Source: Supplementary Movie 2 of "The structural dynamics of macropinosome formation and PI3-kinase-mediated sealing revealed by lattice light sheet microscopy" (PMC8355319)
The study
The authors film living mouse macrophages in 3D to follow the plasma membrane and PI3-kinase products during ruffling and macropinocytosis, the uptake of extracellular fluid into large vesicles called macropinosomes.

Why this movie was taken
It is part of the basic description, showing one cell region in two renderings. The cells are fetal liver macrophages; no drug or added stimulus is stated for this movie. They express Mem-mNG (green, mNeonGreen targeted to the plasma membrane by an Lck lipidation signal, also present on vesicles derived from it) and AktPH-mSc (magenta, mScarlet-I on the Akt PH domain, which binds PIP3 and PI(3,4)P2 and so reports PI3-kinase products). Left: isosurface of Mem-mNG (blue-grey), which hides the interior. Right: orthogonal planes about 0.1 µm thick showing both probes; the planes are moved through the volume at times. White lines outline the boxes. Volumes about 7 s apart; clock in min:s, 00:00 to 05:15; it may hold while planes move. Region 29 × 30 × 19 µm; no scale bar.

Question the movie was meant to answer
How does the membrane surface change shape over time, and where are the two probes at the surface and inside the cell?

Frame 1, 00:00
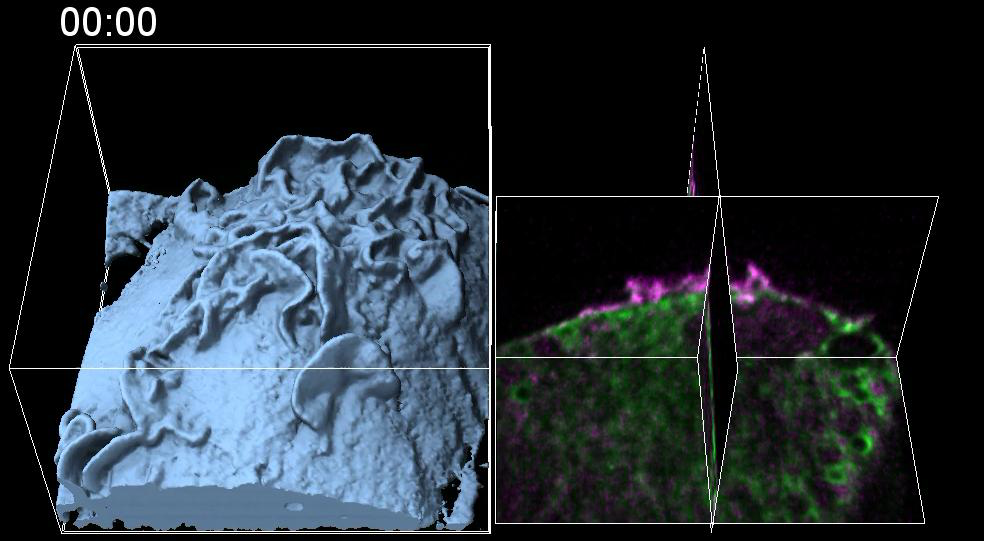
This macrophage samples its surroundings by raising thin sheets of plasma membrane, some of which can curl, fuse and trap fluid in macropinosomes. In macrophages generally, branched actin polymerisation pushes these ruffles out, while PI3-kinase makes PIP3, partly converted to PI(3,4)P2, which helps cups mature and close. Macrophages also do this constitutively, so no stimulus is needed. Mem-mNG marks the plasma membrane and vesicles derived from it, and AktPH-mSc reports where PI3-kinase products accumulate; the movie asks how the surface remodels and where these lipids lie relative to it.

The cell is already ruffling at time zero. Its dorsal surface carries a dense network of folded ridges near the summit, with longer curved ruffles and a broad, fan-like flap on the flank, separated by smoother membrane. AktPH is concentrated on the protrusions at the top of the sectioned cell and much weaker along the adjoining smooth membrane, so PI3-kinase signalling is localised, though folded membrane may add some signal. Inside, Mem-mNG outlines dark-centred vesicles clustered toward one edge, including a large one just beneath the surface with little AktPH. These are probably earlier macropinosomes or endosomes, but a single section cannot prove that the large one is sealed.

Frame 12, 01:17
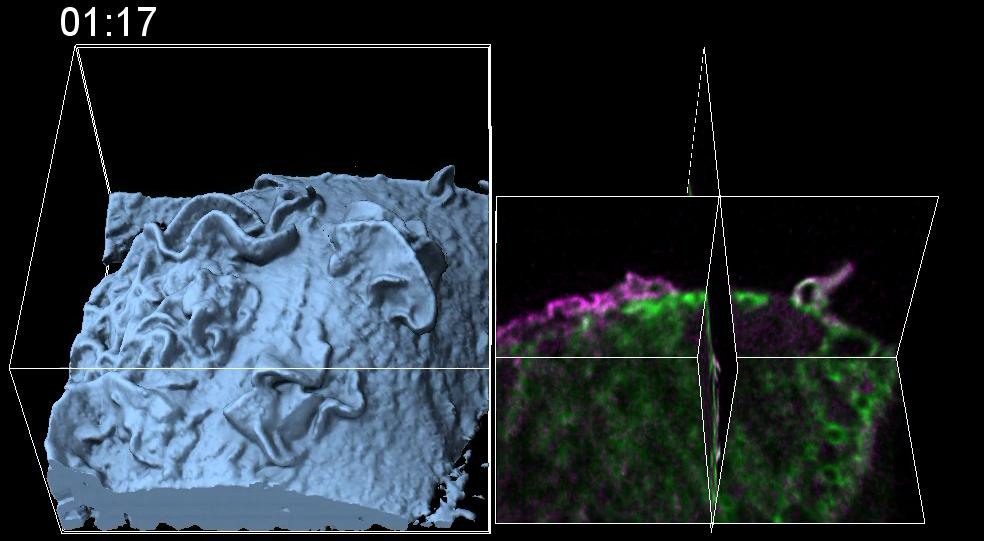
The macrophage's ruffling zone moves outward from the summit onto the flanks, and PI3-kinase products shift with it. The ridge network stays dense, with some ridges joined into loops, until about 00:28. The summit then clears, and by 01:03 it is mostly smooth while tall folded sheets stand around it. In section, AktPH relative to Mem-mNG falls about threefold at the crown between 00:14 and 01:03 and roughly doubles on the adjoining flank. The membrane therefore remains while the lipid signal falls. This pattern suggests a travelling front of actin assembly and PI3-kinase activity, with lipid phosphatases probably resetting the membrane behind it; separate ruffles collapsing and rising could look similar.

Beneath the newly lit flank, a ring about 1 µm across appears at 00:42 carrying mainly Mem-mNG, gains AktPH to a peak near 00:56, then shrinks and is lost from the section by 01:10. It is probably a small new macropinosome that acquires PI3-kinase products once inside, although a fold passing through the plane could look similar.

Individual ruffles last only tens of seconds. The flank flap flattens by 00:14, and a curved, cup-like rim rises there by 00:49, then buckles without visibly sealing. At 01:17, a protrusion carrying both probes has a ring at its base, possibly a closing macropinosome or a curled sheet cut in cross-section.

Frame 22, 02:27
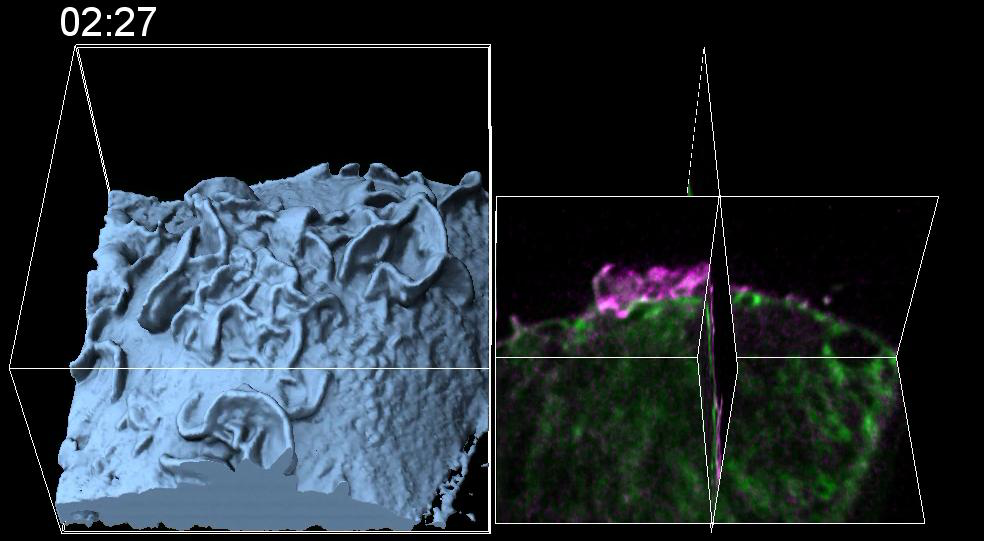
The macrophage re-ruffles membrane it had recently cleared, and PI3-kinase signalling returns with the folds. In section, AktPH at 01:17 lines the flank up to the crown. It climbs back onto the crown from about 01:38, and by 02:27 it has faded from much of the flank, where Mem-mNG persists, and fills a tall cluster of crown folds. This corrects my purely outward front: activity also moves back, as expected if actin and PI3-kinase form an excitable system that can fire again after recovering. Just under the returning folds, compact bodies carrying both probes are seen from 01:31 to 02:20; they are probably small vesicles taken in recently, though the feet of folds could look the same.

Ruffles also reorganise into cups. On the near flank, a straight ridge at 01:38 bends by 01:52 and curves into an open, C-shaped wall around inner folds by 02:13. A second broad bowl develops from a flap beside the summit. Neither visibly seals, and the first is cut by the volume edge. The protrusion with the basal ring becomes a thin sheet by 01:24, then subsides; with no macropinosome seen leaving it, a curled sheet is now likelier, though one could have left the plane.

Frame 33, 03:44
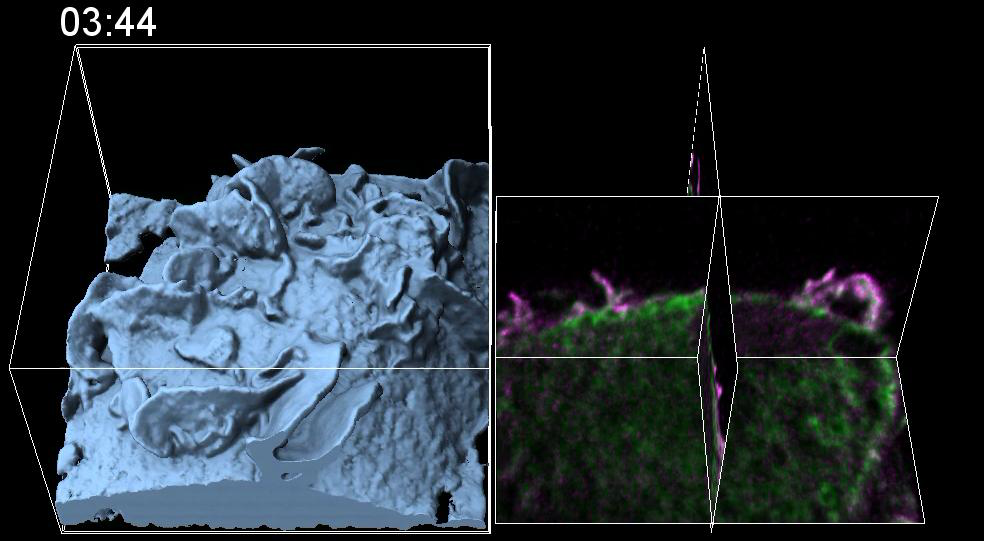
The macrophage runs a second ruffle-and-clear cycle at its crown, strengthening the excitable-system reading. AktPH fills the crown folds at 02:27, appears on slender protrusions along the far shoulder from 02:34, and stays strong at the crown until about 03:16. By 03:44 it has left a crown marked mainly by Mem-mNG while persisting on ruffles to either side. PI3-kinase signalling has again moved outward, probably with actin assembly.

At the foot of the crown folds, an AktPH-rich pocket is open below at 02:27, arches over at 02:34 and forms a closed outline around a small dark centre at 02:41. It breaks up by 02:55 and is largely gone from the section at 03:02. This is a strong candidate for macropinosome closure, and the study's own description lists one at 02:41, although it does not say which structure. The near-flank cup is the other possibility: its rim folds inward at 02:41 and only a low, lumpy dome remains at 02:48, which collapse or rapid closure would both explain.

Ruffles also coarsen: the fine ridge mesh gives way to fewer, broader sheets by 03:16, and a new near-flank wall grows from about 02:55 into a long, open trough beside a tall sheet. On the shoulder, upright protrusions at 03:30 give way by 03:44 to an AktPH-rich arch around a dark space that still holds inner sheets, probably an overhanging cup; one section cannot show whether it is sealed.

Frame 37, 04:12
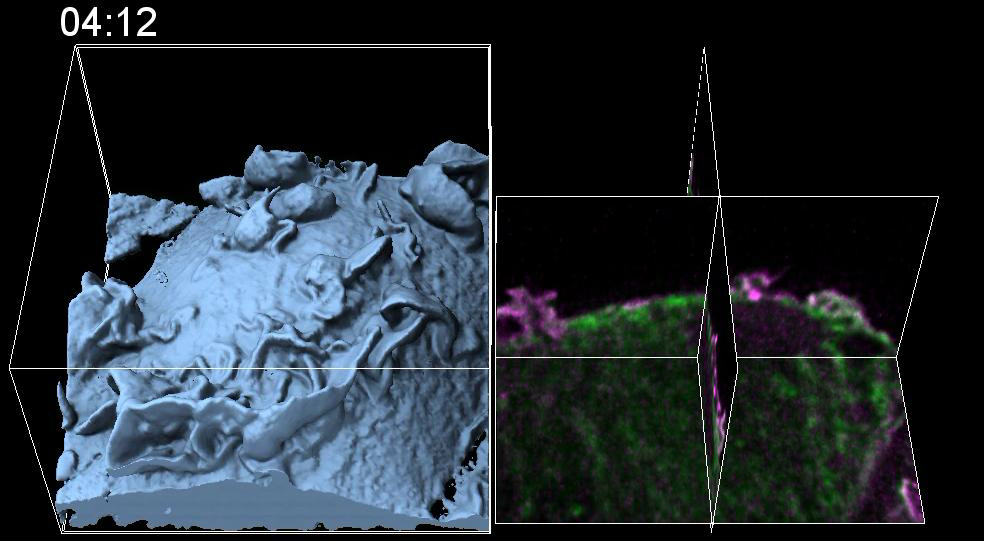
The macrophage extends the clearing of its dorsal membrane: the crown, already free of tall folds at 03:44, has not re-ruffled, and the smooth zone widens while new folds arise at its edge. Ruffles across the middle shrink by 03:58, and a protrusion left of the crown in section is gone by 04:05, leaving mainly Mem-mNG. Beyond the crown, AktPH brightens along nearly flat membrane at 03:58–04:05, and a small ruffle with a compact AktPH-rich body beneath it stands there by 04:12. PI3-kinase products may therefore precede visible protrusion here, although low folds could add signal.

The shoulder arch keeps its loop around inner sheets through 04:05, then drops within about 7 s into a low dome with proportionally less AktPH. No AktPH-rich ring is left below it in this section, so collapse is likelier than closure; the dark vesicle beneath was already there at 03:44, so it is not evidence of new uptake.

On the near flank, the trough deepens, an inner partition divides it, and its rim meets the neighbouring tall sheet by 04:12. Joining walls could build a macropinocytic cup, but its mouth remains open. Near the summit, a domed sheet shrinks to a knob, perhaps by actin disassembly and membrane retraction.

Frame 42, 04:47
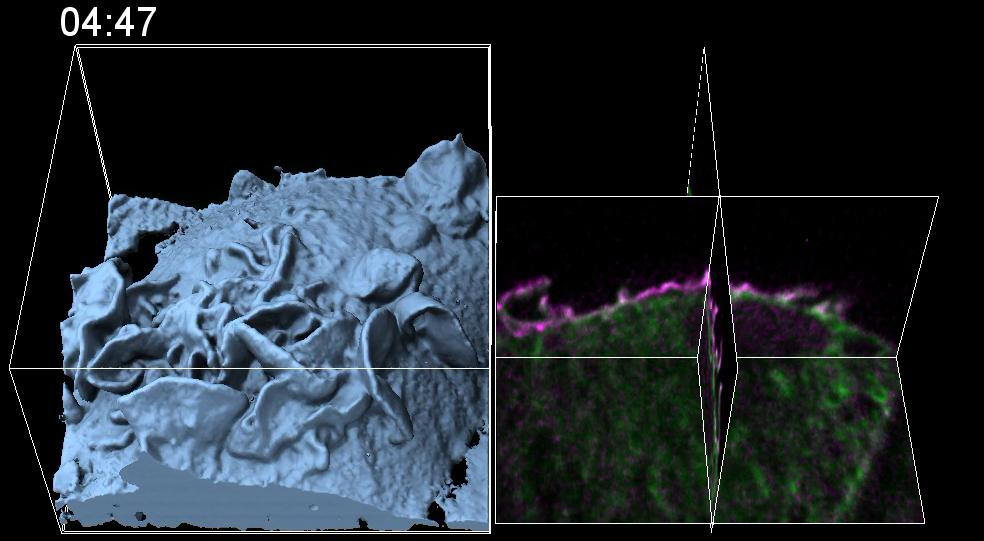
The macrophage re-ignites PI3-kinase signalling across the dorsal membrane it had just cleared. In section, the stretch leading to the crown is marked mainly by Mem-mNG until 04:33; AktPH returns near the crown at 04:40 and lines almost the whole stretch by 04:47. This membrane is still low, so PI3-kinase products again seem to accumulate before tall ruffles there. Elsewhere on the clearing, a short curved ridge at 04:33 grows into branching folds by 04:47, so the lead is not shown everywhere. Spread within about 7–14 s fits an excitable wave, probably coupled to actin assembly, while older knobs near the summit shrink away.

The near-flank trough did not mature into the cup I suggested: its wall folds over from 04:26 and becomes two broad flaps by 04:40, without visible sealing. Behind it, ridges enclose a deep pocket whose mouth narrows by 04:47 but stays open. In section, an AktPH-rich sheet beyond the re-ignited stretch curls around a dark space, probably an open cup.

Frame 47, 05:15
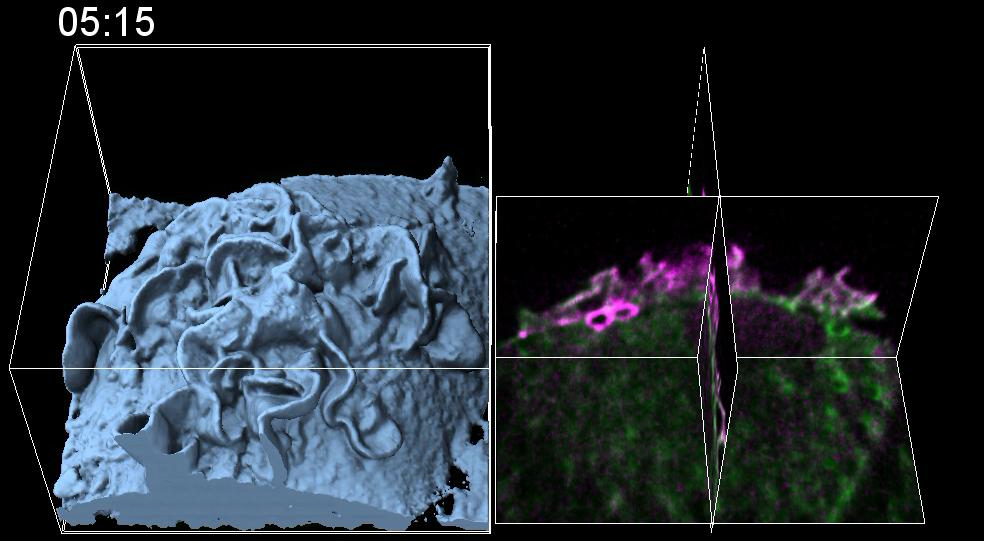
The macrophage turns the re-ignited membrane into tall ruffles, so here PI3-kinase products did precede full protrusion: at 04:47 AktPH relative to Mem-mNG was already near its plateau, while the folds stood at less than half the roughly 2 µm they reach by 05:01–05:08. PI3-kinase products may help organise this protrusion, but actin is not imaged and stacked folds add to the signal. Over the far shoulder, a second group of ruffles rises, while membrane between it and the crown is marked mainly by Mem-mNG.

Beneath the new folds, two rings about 1.5 µm across take shape. Their dark centres are outlined at 04:54, when AktPH is still weak; AktPH then roughly doubles around them by 05:15 while Mem-mNG stays level, so the lipid signal builds on compartments that already exist. In other macrophages AktPH peaks before or during cup closure (PMC4310286). The study describes recruitment after closure, and lists a closure in this movie at 05:15, so these are probably new macropinosomes; a neck outside the section is not excluded.

Across the dorsal surface, branching ridges broaden into curved, cup-like walls. The deep pocket is lost beneath a spreading sheet, without visible sealing, and one near-flank flap abruptly shrinks by 05:15, showing that ruffles still collapse while others build.

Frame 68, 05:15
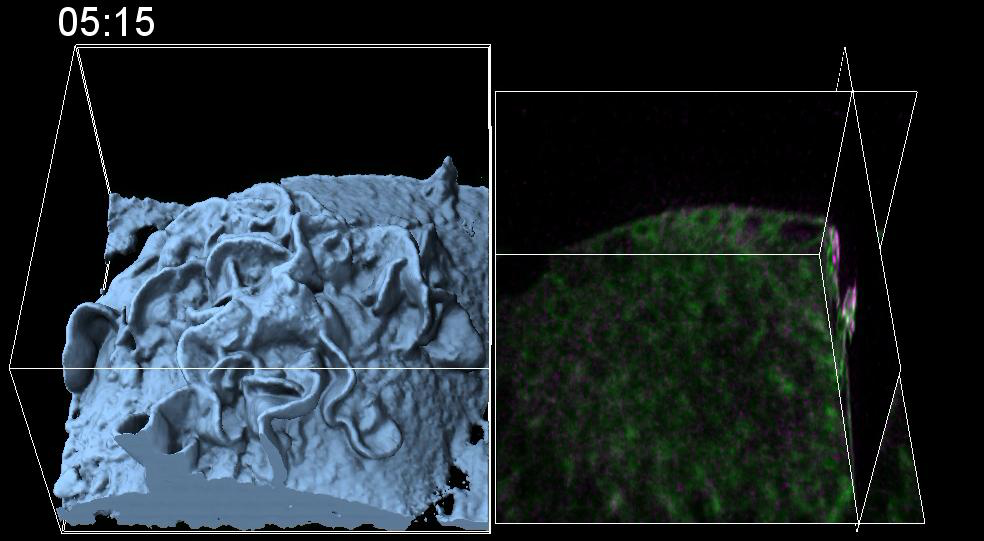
The macrophage is held at one instant here: the clock stays at 05:15 and its surface does not change while the planes move through it. The differences in section are therefore spatial, and they show that PI3-kinase products occupy a restricted ruffling domain rather than the whole plasma membrane. AktPH lines dense folds and loops across the crown, thins to a low band with a small fold, then is almost absent from smooth dorsal membrane, where Mem-mNG remains. The crossing plane still cuts AktPH-rich ruffles nearby.

The paired AktPH-rich rings give way to compact patches in adjacent sections, which favours small, rounded compartments over long folds and modestly strengthens the case for nascent macropinosomes. Their necks are not resolved, so sealing remains unproven. Deeper, larger dark-centred vesicles carry Mem-mNG but little AktPH, as expected if macropinosomes lose these lipids after closure. The broad dark region beneath the crown, with faint AktPH, is probably the nucleus.

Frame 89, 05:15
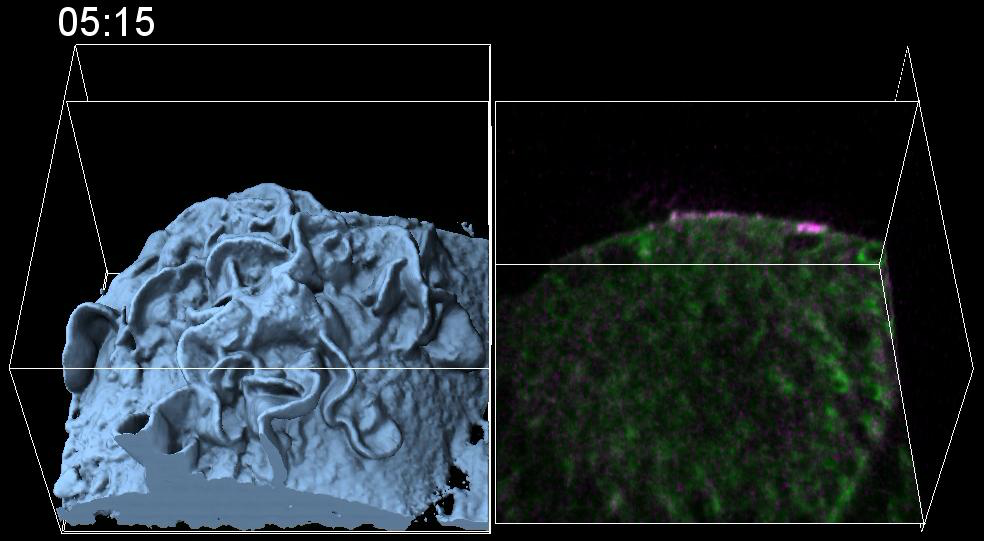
The macrophage is still held at one instant: its surface does not change, and the far spike disappears only because the moving plane cuts it away, so this is not retraction. The sections show that the cell keeps vesicles with different lipid signals close together. Beneath smooth dorsal membrane, two large Mem-mNG rings enclose dark lumens with little AktPH, which fits internalised compartments past their PI3-kinase phase, probably earlier macropinosomes. Many smaller Mem-mNG rings and puncta lie deeper, probably in the endosomal system.

By the base of the spike, AktPH instead fills a broad patch rather than tracing a rim. This could be membrane cut face-on or mScarlet-I held in an internal compartment, so it is not clear evidence of local PI3-kinase activity.

As the plane returns toward the ruffles, AktPH lines part of the crown and forms a compact bright patch just above a dark space. That patch may be a low fold or the roof of a new macropinosome; closure is unresolved.

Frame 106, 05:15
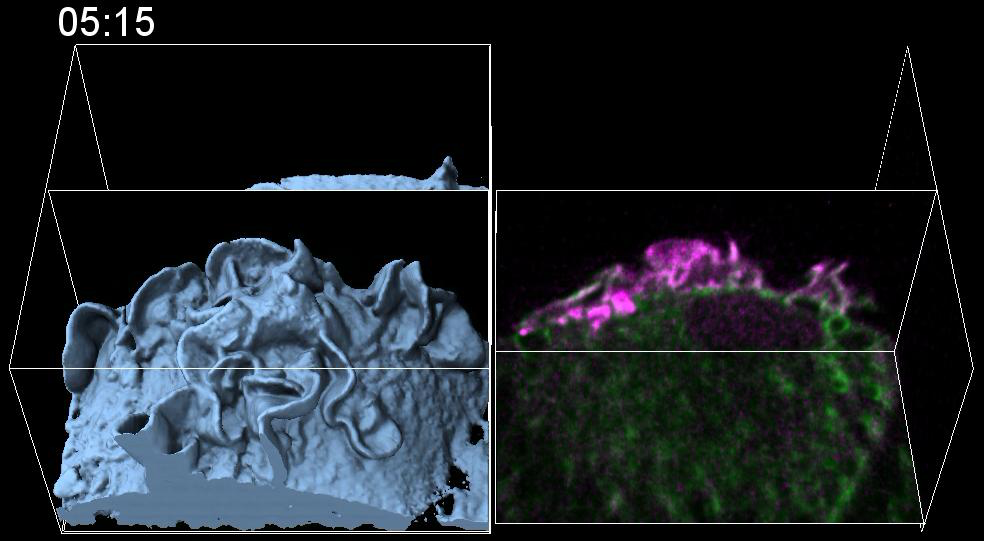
The macrophage is still held at one instant, so the lost ridges and reappearing spike come from the moving cut. The sections show that PI3-kinase products fill a deep ruffling domain: AktPH goes from a thin band on smooth membrane to a cluster of crown folds, then to a nearly continuous canopy of loops across the dorsal surface. Under the crown, the cell-body membrane over the nucleus carries mainly Mem-mNG, so these lipids are concentrated in the folds, perhaps because the folds restrict their escape or hold active PI3-kinase.

On one flank, compact AktPH-rich bodies lie beneath a sheet with proportionally more Mem-mNG. They are plausible nascent macropinosomes, though packed folds could look the same. The earlier compact patch gives way to a small loop around a dark space and then low folds, which leaves a pocket as likely as a sealed vesicle. On the opposite shoulder, a rounded Mem-mNG vesicle with little AktPH lies just below AktPH-rich ruffles, probably a compartment past its PI3-kinase phase.

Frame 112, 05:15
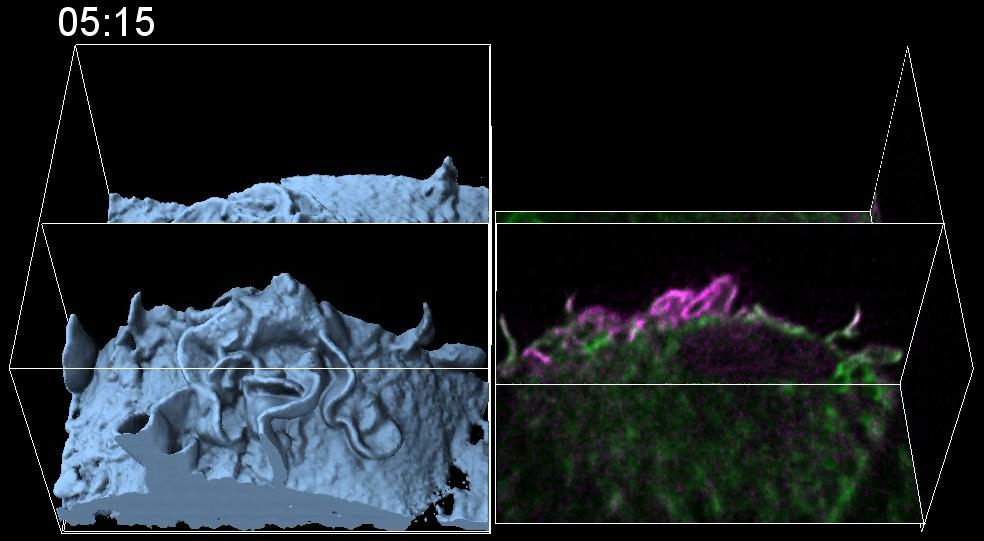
The macrophage is still held at one instant, so ruffles that shorten or vanish are being cut away by the moving plane, not retracting. The sections strengthen the case for new macropinosomes. The compact AktPH-rich bodies on the flank open into the same two touching rings that formed in the timed part, then shrink to a patch and disappear. They span only about 1.5 µm in depth, similar to their width, as expected for small rounded compartments. Packed folds, my earlier alternative, now look unlikely, although a neck too narrow to resolve could still join them to the outside. Because their AktPH rose after their outlines appeared, its strength probably marks early macropinosomes gaining PI3-kinase products around or after closure, rather than cups still waiting to close.

At the crown, the canopy resolves into two AktPH-rich loops standing above the cell body, probably folded sheets or flattened cups rather than internal vesicles. Slender ruffles on the opposite shoulder and a curled sheet at the flank edge carry proportionally more Mem-mNG, so protruding alone does not give membrane the crown's high AktPH signal.

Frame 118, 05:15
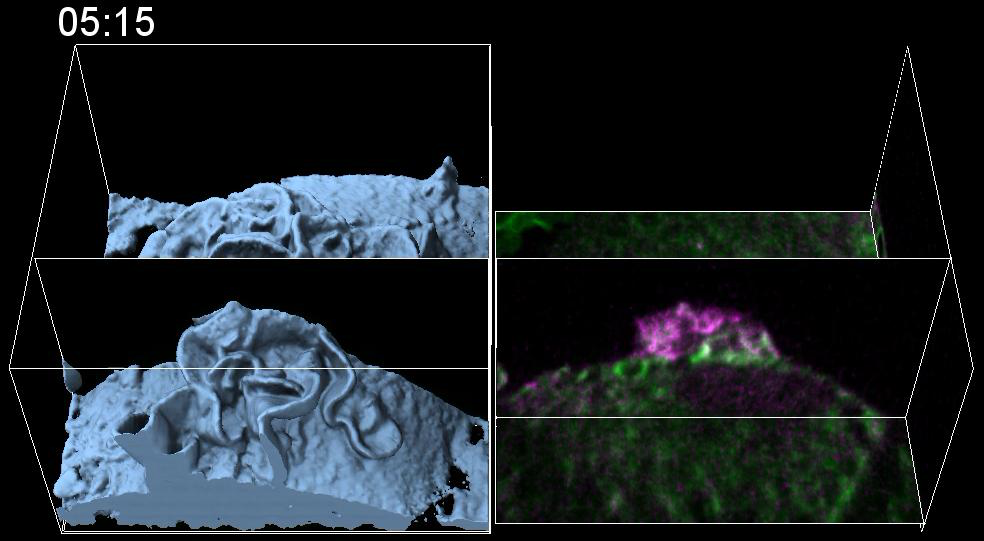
The macrophage is still held at one instant, so the ruffles lost from both shoulders have been cut away, not retracted. These sections show its crown folds forming one large, cup-like structure. The two AktPH-rich loops join into a broad arch over a dark space, then give way to a mottled AktPH-rich patch, as expected where the plane grazes a curved wall. The surface shows a bowl-like wall there with folds inside, so the space is more likely fluid within an open cup or under an overhanging sheet than a sealed macropinosome.

PI3-kinase products are uneven even within this structure: AktPH dominates the roof and one side, while the other side and the cell body below carry proportionally more Mem-mNG. Local lipid production and breakdown probably outpace mixing along the membrane.

On the flank, a small AktPH-rich ring opens around a dark lumen, then shrinks and disappears across sections, making it another candidate nascent macropinosome, with sealing still unproven.

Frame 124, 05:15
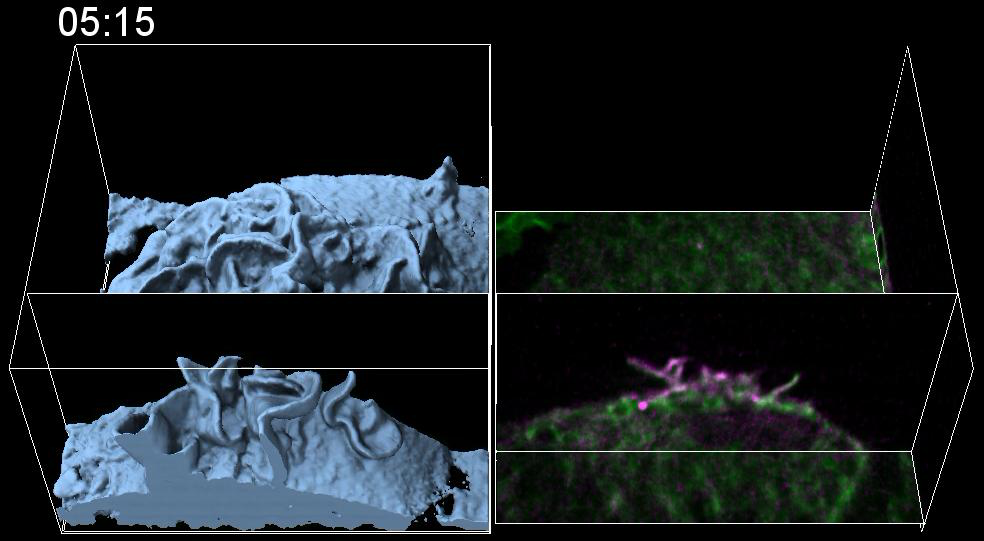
The macrophage is still held at one instant, so the crown wall is being cut away, not collapsing. The sections support the open-cup reading: its broad AktPH-rich patch narrows to a looped cluster on a slim base, then resolves into thin, forked sheets with free edges. The surface shows the same wall ending as upright flaps around inner folds, with no sealed roof over the space. Much of the crown's apparent thickness is therefore folded membrane with fluid between the sheets, the arrangement from which ruffles could later close into macropinosomes.

PI3-kinase products still extend to the tips of these thin sheets, so strong AktPH does not depend only on stacked folds or a grazing cut. The cell-body membrane beneath carries mainly Mem-mNG. A bright AktPH-rich spot appears just under the sheets' base, beside small Mem-mNG rings with little AktPH. It could be a small nascent macropinosome or the foot of a fold, whereas the rings are probably compartments past their PI3-kinase phase.

